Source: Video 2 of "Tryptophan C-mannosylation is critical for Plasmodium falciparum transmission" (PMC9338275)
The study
The authors ask what DPY19, an enzyme that attaches mannose to tryptophan in certain parasite proteins, does in the human malaria parasite. They compare the parental line NF54 with parasites lacking the DPY19 gene, in blood, sexual and mosquito stages.

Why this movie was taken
It is one of the NF54 (unmodified control) recordings of male gametocytes, sexual-stage parasites that sit inside human red blood cells, after activation in ookinete medium. Live lattice light-sheet imaging at 23 °C, rendered in 3D. After a title card there are two boxed views: cyan, membranes (Di-4-ANEPPDHQ); orange, tubulin (SPY650-tubulin). Methods state about one volume per second and imaging from addition of the cells to the medium; playback may skip time points. A small clock is printed and appears to read about 24 min 41 s in the last frame. The scale bar is partly cut off, so its value is uncertain.

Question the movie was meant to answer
After activation, how do the male parasite's shape and tubulin change over time, and what happens to the parasite in relation to its host red blood cell?

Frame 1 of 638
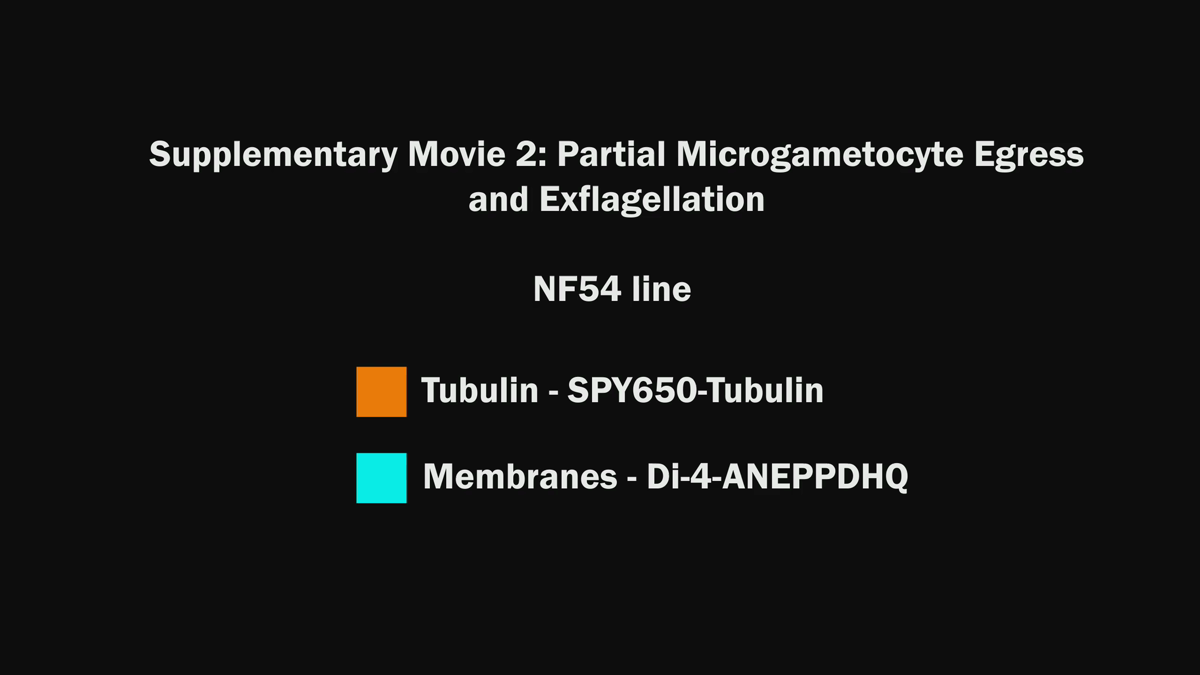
The system is a male gametocyte of *Plasmodium falciparum*, a sexual-stage parasite enclosed by a parasitophorous vacuole inside a human red blood cell. From other work, a mature gametocyte is a crescent stiffened by subpellicular microtubules beneath its inner membrane complex, and it stays arrested until a mosquito takes it up. A drop in temperature and xanthurenic acid then trigger cGMP and calcium signalling. The cell rounds up as its microtubule corset comes apart, replicates its genome three times and assembles about eight axonemes in the cytoplasm. Usually the vacuole membrane breaks first and the red-cell membrane after it, before motile male gametes pull free in exflagellation. Here ookinete medium at 23 °C supplies the trigger.

SPY650-tubulin should report the change from cortical microtubules to axonemes, and Di-4-ANEPPDHQ should outline parasite and host membranes, so the recording can relate tubulin remodelling to escape. NF54 still has DPY19, so it gives the baseline for parasites lacking this tryptophan mannosyltransferase.

No cell is visible yet, so this frame cannot show whether the parasite is still a crescent or already rounded. The title card announces partial egress with exflagellation, suggesting that gametes may emerge without the parasite fully leaving its host cell; the coming frames must show that.

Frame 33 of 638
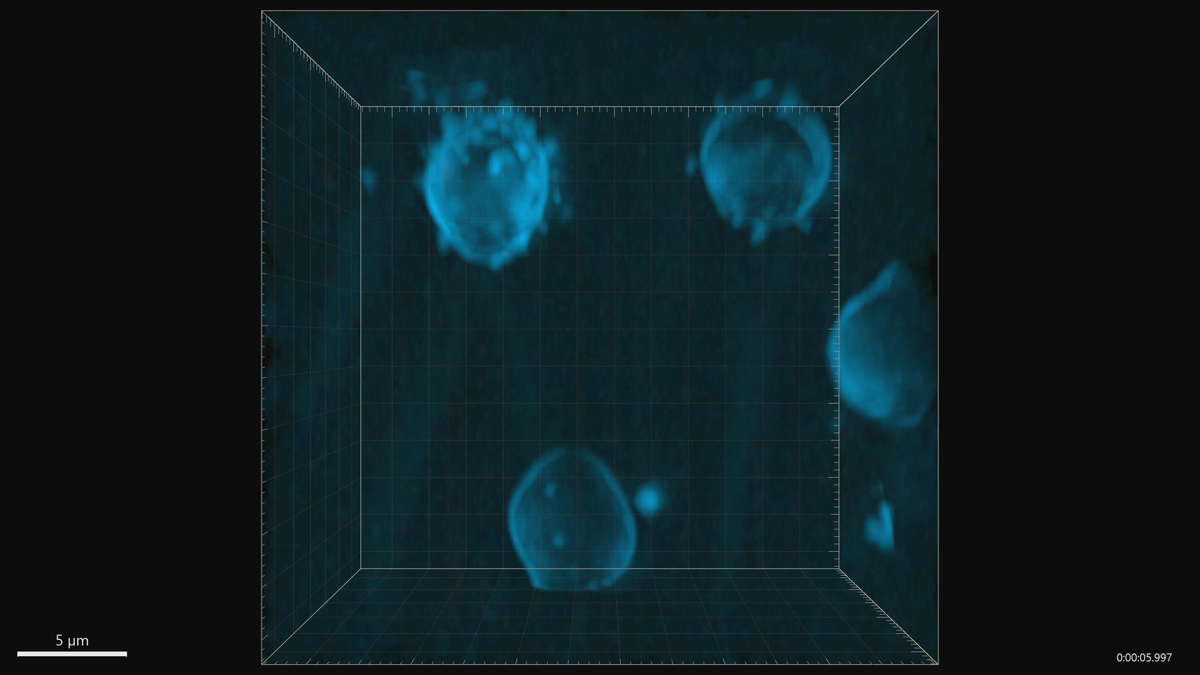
The recording opens about 6 s in on its own clock, with four red-cell-sized bodies outlined by Di-4-ANEPPDHQ. None has a crescent outline and none holds a tubulin structure, so no gametocyte can be identified in the volume yet. A male just after activation could still be inconspicuous here, because tubulin would be weak until axonemes grow; what argues against one is that no cell shows a parasite outline inside the red-cell rim.

The brightest cell is probably a crenated, partly sphered red cell: its strong membrane signal follows a surface studded with small projections, and no closed inner outline is seen. Stored red cells often become spiky, and amphipathic dyes can push them that way by expanding the outer leaflet. Spikes have also been reported on host cells before male egress (PMC8853644), so they neither prove nor exclude a parasite. The smooth cell with only small internal spots looks like an uninfected red cell.

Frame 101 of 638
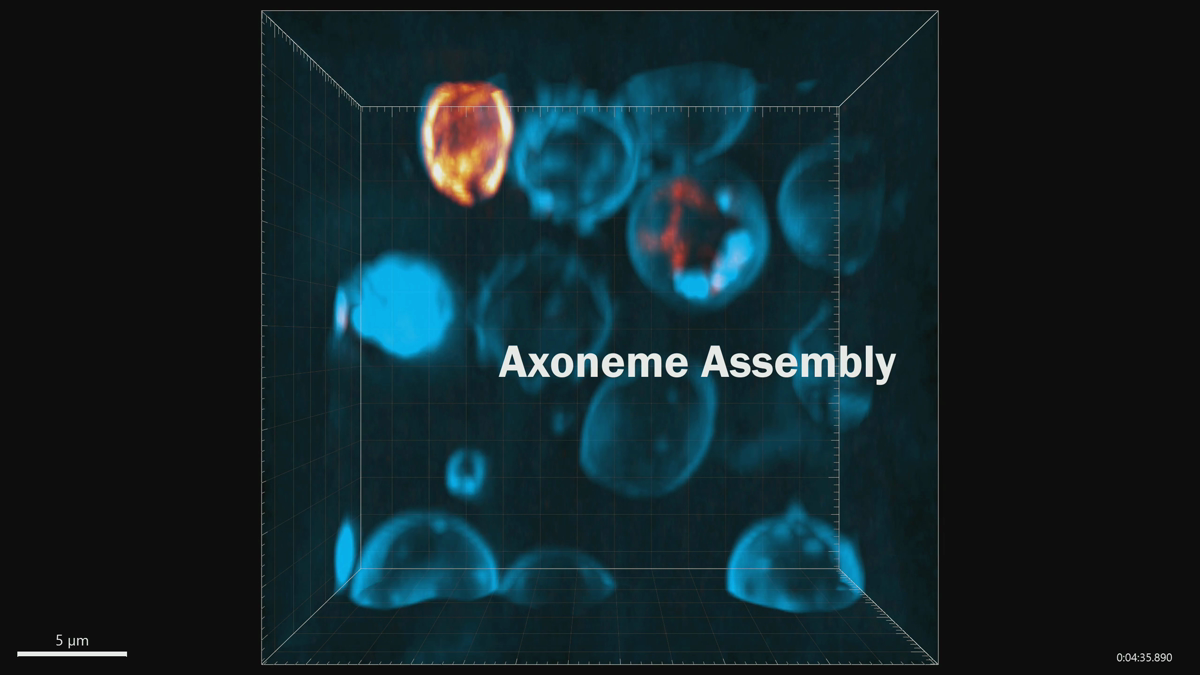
The male gametocyte is most likely the weakly labelled parasite, which is only now assembling axonemes. It drifts in at about 2:06 to 2:18 already round, inside a smooth, thin host rim that also holds bright membrane clumps, with almost no tubulin. Between about 3:00 and 4:36 its SPY650-tubulin rises roughly threefold, from faint patches to short curved strands, while a far brighter neighbour hardly changes. New microtubules in this one cell explain that better than dye entering the whole sample. In other work male tubulin labelling likewise grows as axonemes elongate and coil around the parasite (PMC8853644).

The clumps could be vesiculated vacuole membrane, which in P. berghei collects inside the red cell before it opens (PMC5824807).

The bright neighbour enters by 1:42 as an elongated gametocyte with tubulin along its whole margin. That looks like a persisting subpellicular corset, and in the authors' companion NF54 recordings parasites labelled macrogametocytes look the same, so it is probably female. By 4:36 it is shorter and broader, partly because it was tilted and cropped.

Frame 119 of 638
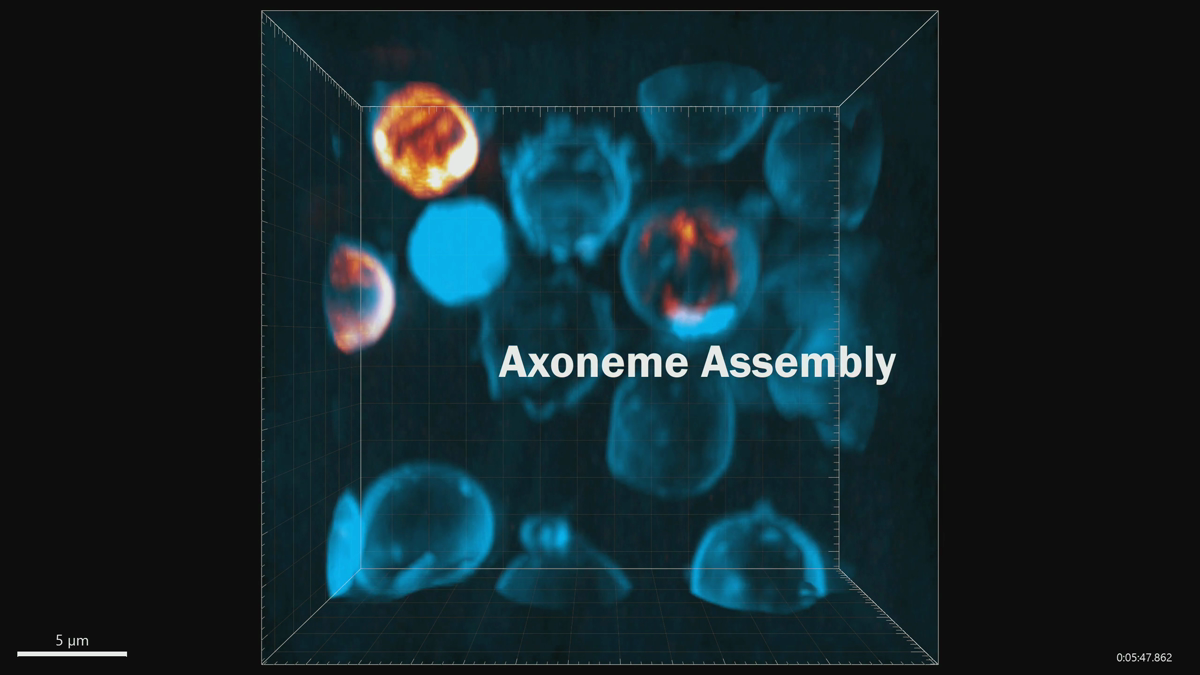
The male's axonemes are now taking up their coiled position. Its tubulin roughly doubles between 4:36 and 5:42, and the patches join into a ring around a dark interior by 5:24, still well inside a continuous round host rim. In other work axonemes wrap around the enlarged, replicating nucleus, which probably fills that interior. As the cell tumbles, the ring turns into a basket of strands and the membrane clump moves with it, so ring and basket are two views of one structure. No opening in the host rim is visible.

The brightly labelled gametocyte has very probably rounded up: its length-to-width ratio falls from about 1.3 at 4:36 to about 1.1 from 5:18, with a diameter near 5 µm, once it is clear of the volume edge. A turning cell could still exaggerate this. Its tubulin stays spread over the whole cortex, as in the activated macrogametocytes the authors label elsewhere, so the change is probably a female rounding rather than axonemes forming.

A second bright gametocyte drifts in at the volume edge.

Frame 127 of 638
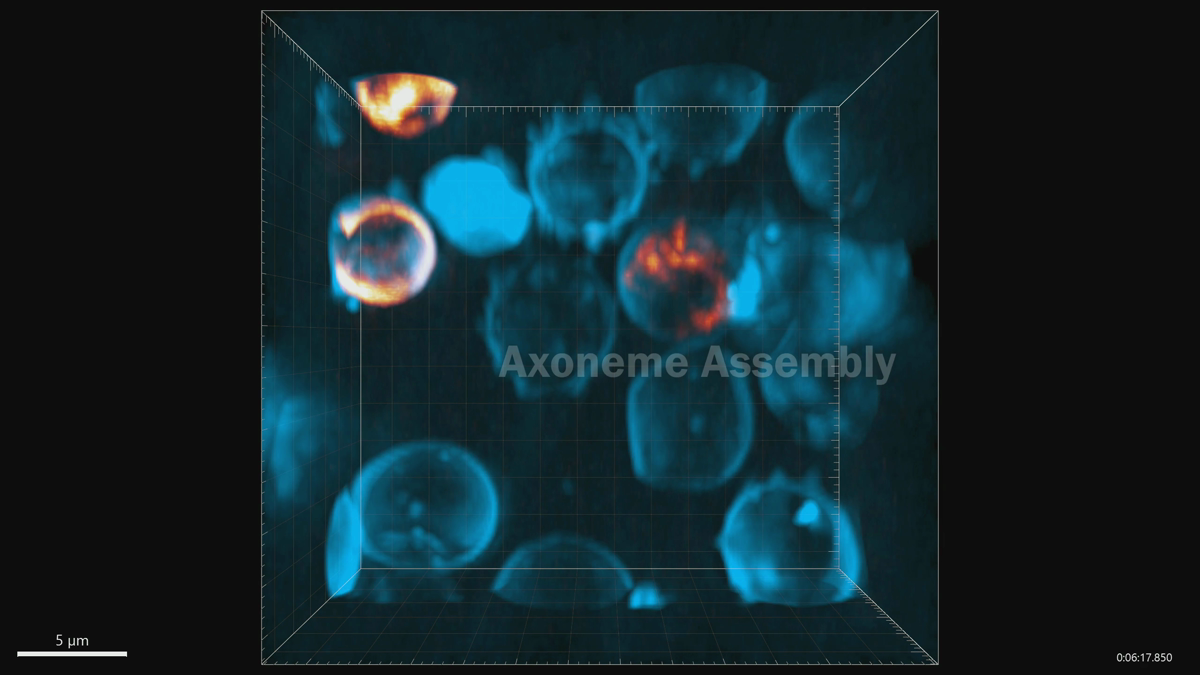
The male continues to build axonemes inside its red cell: at 6:18 clustered tubulin strands lie within a still continuous round host rim, with the membrane clump at one side. The clump and tubulin shift together, most simply by tumbling, and no flagellum or breach is visible.

The second bright gametocyte is now seen almost whole. Between 5:48 and 6:18 it drifts in from the volume edge, revealing a nearly continuous tubulin shell around a darker centre. The shell's apparent completion is therefore the cell entering the volume, not new polymerisation. A smooth, cell-wide rim of tubulin is what subpellicular microtubules give in a rounded gametocyte, and the authors' labelled macrogametocytes look the same, so it is probably a female or an unresponsive gametocyte rather than a male with coiled axonemes. Membrane signal overlaps the shell on one side, with small tags just outside; they do not show whether its host cell has ruptured.

The first bright gametocyte is drifting out, so its flattened outline says nothing about its shape.

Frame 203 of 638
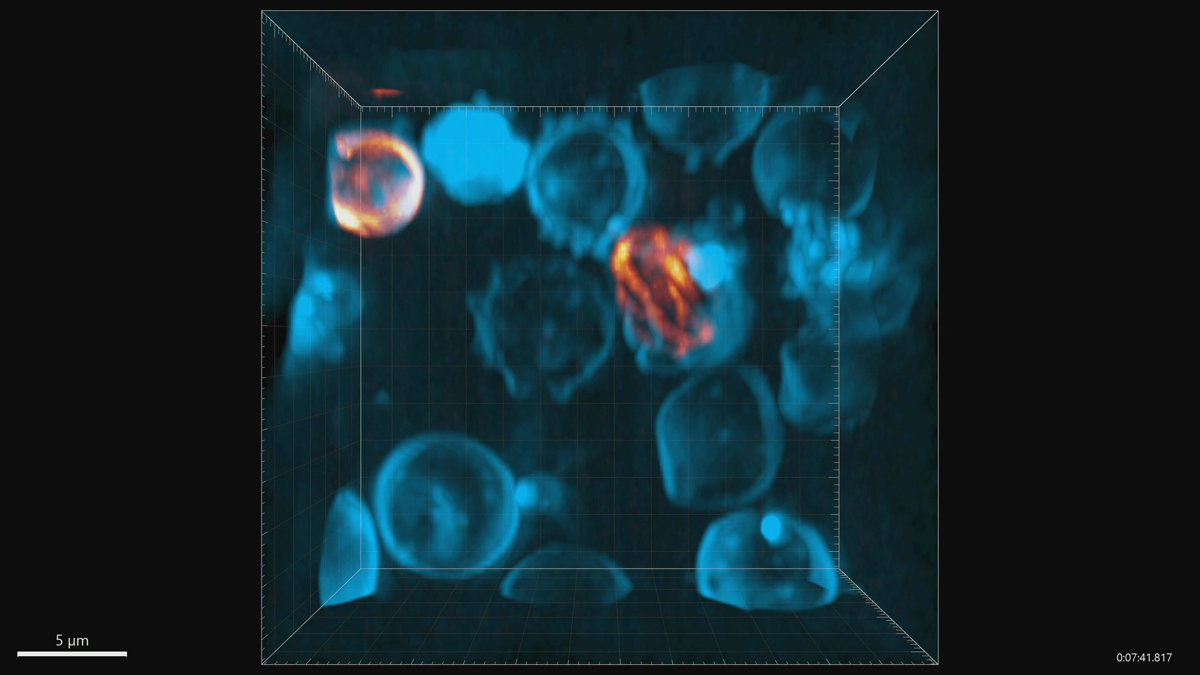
The male is pushing partway out of its red cell before any flagellum is free. Until 6:54 its tubulin ring sits inside a smooth, unbroken round host rim. By 7:18 that rim is no longer a complete circle: tubulin reaches past it on one side, and the remaining membrane thickens into a cup on the other, which is the contour the authors trace as partial egress. By 7:42 the parasite bulges from one side of this cup, which carries wrinkles where it meets the parasite. Tumbling alone would not break the rim, though overlap in projection could exaggerate the protrusion. In other work the host cell usually opens at a single pore (PMC8853644) and perforin-like proteins help permeabilise it; here the opening itself is not resolved. The membrane clump stays beside the parasite, at the edge of the cup.

Tubulin has brightened further and resolved into several roughly parallel curved strands. The ring becomes stripes partly because the coil turns, but the steady rise also fits continued axoneme growth.

The second bright gametocyte keeps its closed tubulin shell and shows no egress; the first has nearly left the volume.

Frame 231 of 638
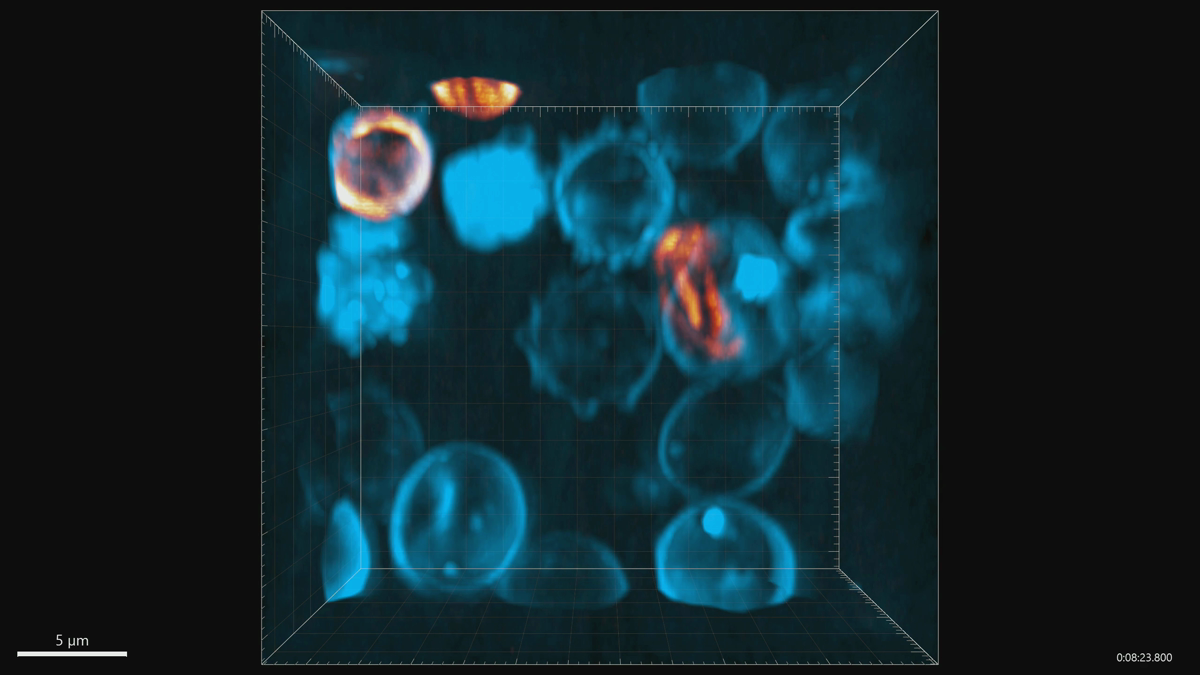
The male rests half out of its red cell, with its axonemes still coiled in a compact bundle and no free flagellum by 8:24. The membrane now forms two compartments: one holds the clump and has no tubulin, as an emptied host cell would, and the other lies around the tubulin bundle at its side. By 8:24 a membrane edge runs obliquely across the bundle, whose far end lies beyond the rounded host outline. This supports protrusion through an opening in the host membrane, although a projected view cannot prove that the edge is the rim of that opening.

Tubulin narrows from several spread strands at 7:42 to two or three lengthwise ones. A flat coil turning toward edge-on is the simplest explanation, though squeezing at the opening could contribute.

The second bright gametocyte keeps its tubulin shell around a darker centre. The lobed membrane mass now touching it drifted in separately and lacks tubulin, so it is probably a crenated red cell rather than shed host membrane. Another bright gametocyte, probably the first, re-enters at the volume edge with parallel cortical stripes, as subpellicular microtubules would give.

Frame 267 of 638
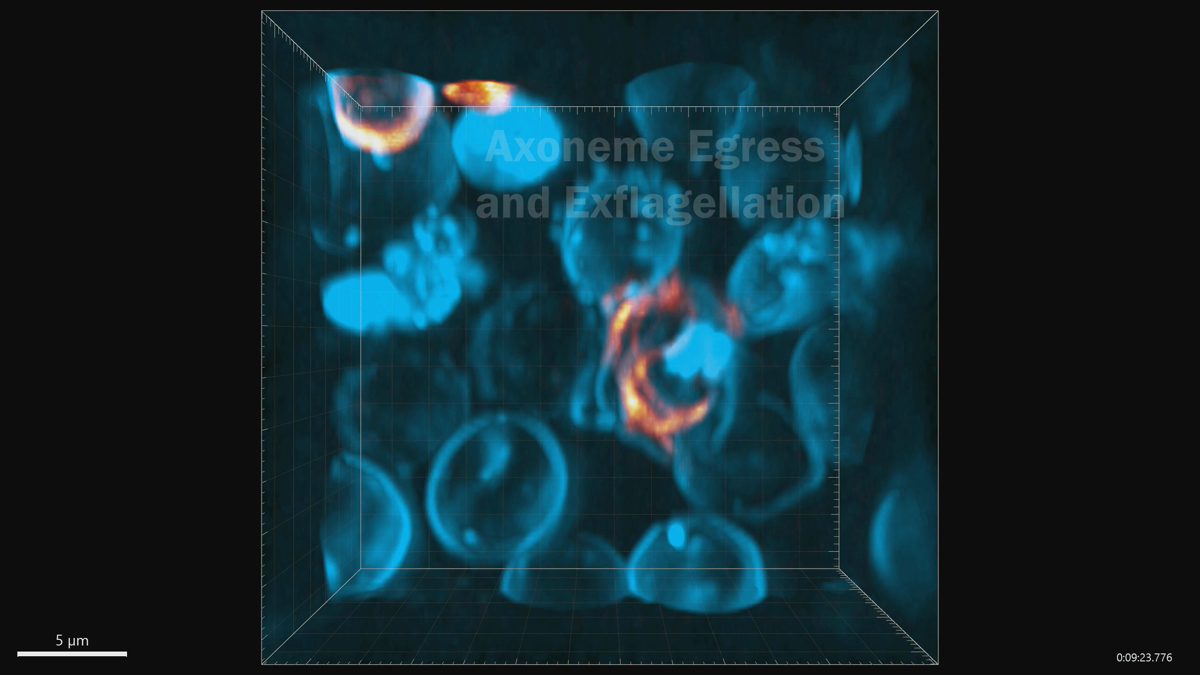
The half-emerged male is probably starting exflagellation, when its axonemes become motile and push outward. Until about 9 min its tubulin stays a compact bundle crossing the edge of the host outline. By 9:12 the protruding end flares, and 12 s later the bundle has opened into a broad C of separated strands, with short projections at both ends and fainter tubulin across the clump. A coil turning face-on could give the C shape, but not so easily the loose ends. Neighbouring membranes also shift and fold beside it, as beating axonemes might cause, though drift contributes.

The authors' caption now marks axoneme egress, but no long free flagellum is resolved. The host cup is no longer traceable as one rounded outline; several curved membrane edges lie beside the parasite, and the clump remains attached. This fits a host membrane that was opened earlier and is only partly shed. About two minutes separate the first protrusion from this loosening, so here the parasite began to leave before its axonemes visibly moved.

The second bright gametocyte keeps its closed tubulin shell until it drifts into the volume edge.

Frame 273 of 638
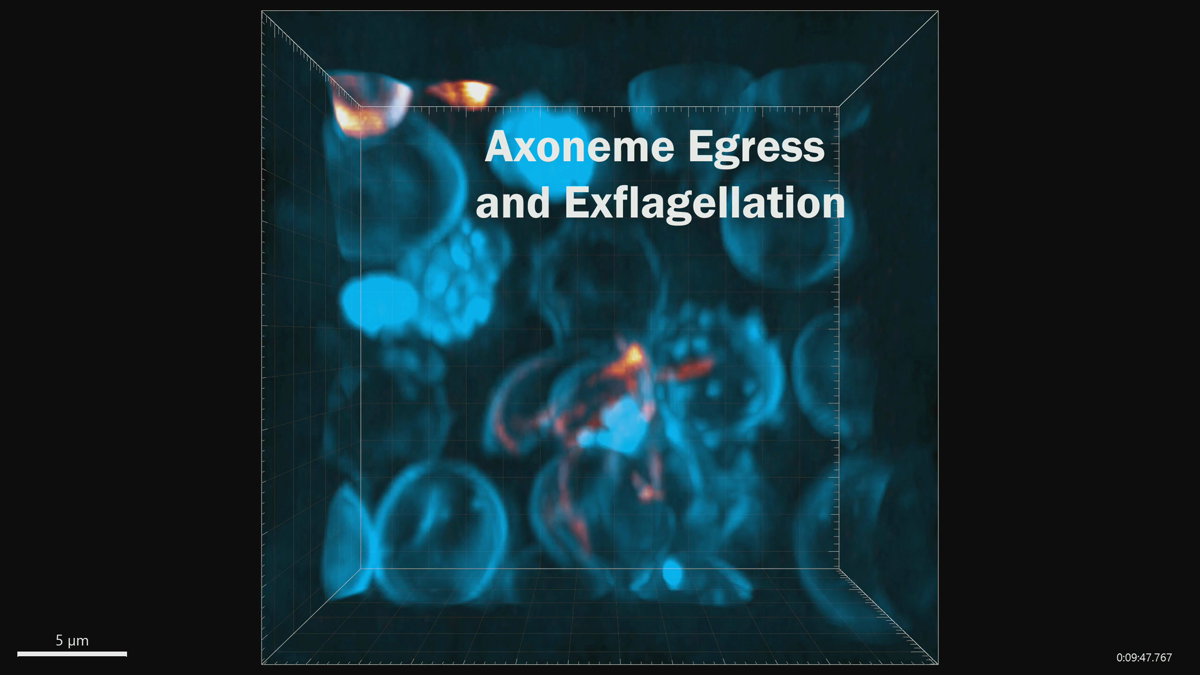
The male is now exflagellating: its axonemes are unwinding and reaching outward as slender flagella, so the loosening seen at 9:24 was not just a turning coil. At 9:36 a smaller tubulin arc still hugs the clump while separate pieces lie beyond it. By 9:48 the coil has broken up into a bright knot beside the clump and thin strands pointing several ways, curving along neighbouring red cells or crossing the spiky one. Tubulin looks dimmer and broken probably because axonemes have spread and beat faster than each volume is recorded, rather than because they depolymerise.

Neighbouring red cells shift and crowd around the parasite, probably dragged or pushed by beating flagella; in other work, emerging male gametes adhere to neighbouring red cells (PMC8853644). The clump stays with the knot, but overlapping contours now hide which membrane belongs to the host, so how much of the red cell is still attached cannot be judged. No gamete has clearly detached. The two bright gametocytes are cropped at the volume edge and remain compact.

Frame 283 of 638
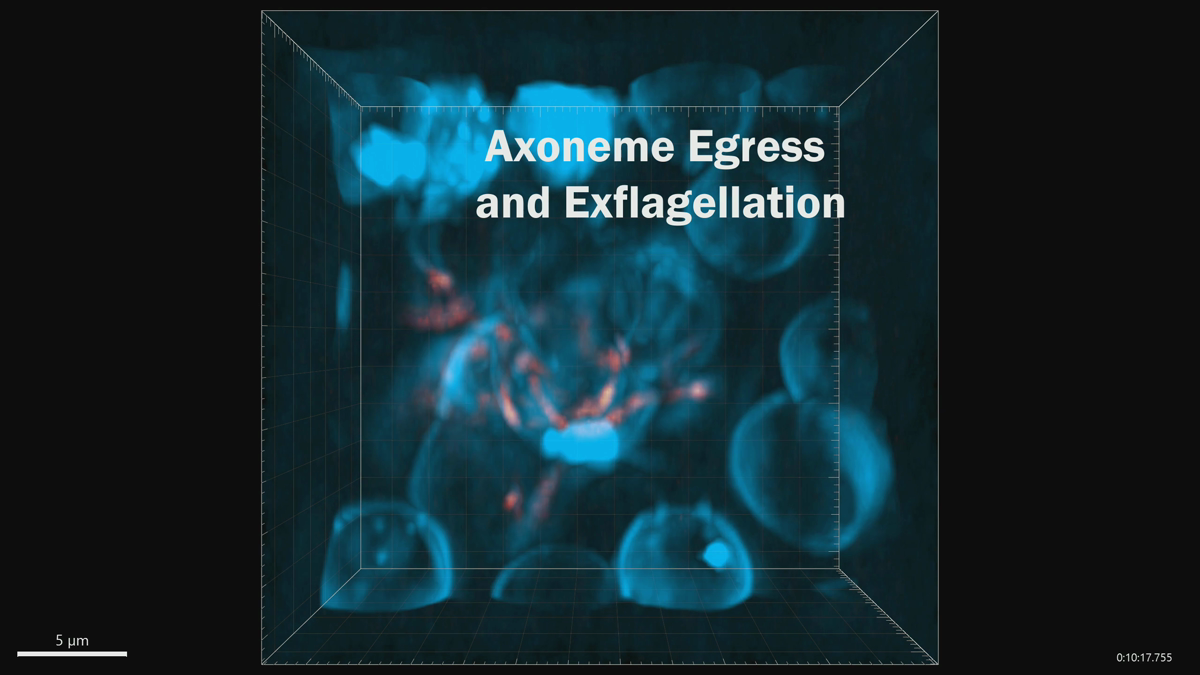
The male continues exflagellating, its axonemes now driving flagella that sweep widely while most still seem tethered to the parasite body. By 9:54 the bright knot has thinned, one strand reaches toward the spiky red cell, and a broad tubulin haze lies on the opposite side, as a flagellum moving during the recording of one volume would produce. By 10:06 that haze has gone and short, kinked strands lie close to the clump. Twelve seconds later several converge on it, with other pieces a few micrometres away. Such reversals fit dynein-driven bending better than growth or loss of microtubules.

Red cells beside the flagella blur, fold and change neighbours while those farther away keep smooth outlines, so local pulling or pushing is likely, on top of drift. The clump probably marks the residual gametocyte body with gathered membranes. The outlying tubulin could be free gametes or flagella with dim connecting stretches, so detachment remains unproven, as does host-cell shedding. The two bright gametocytes have left the volume.

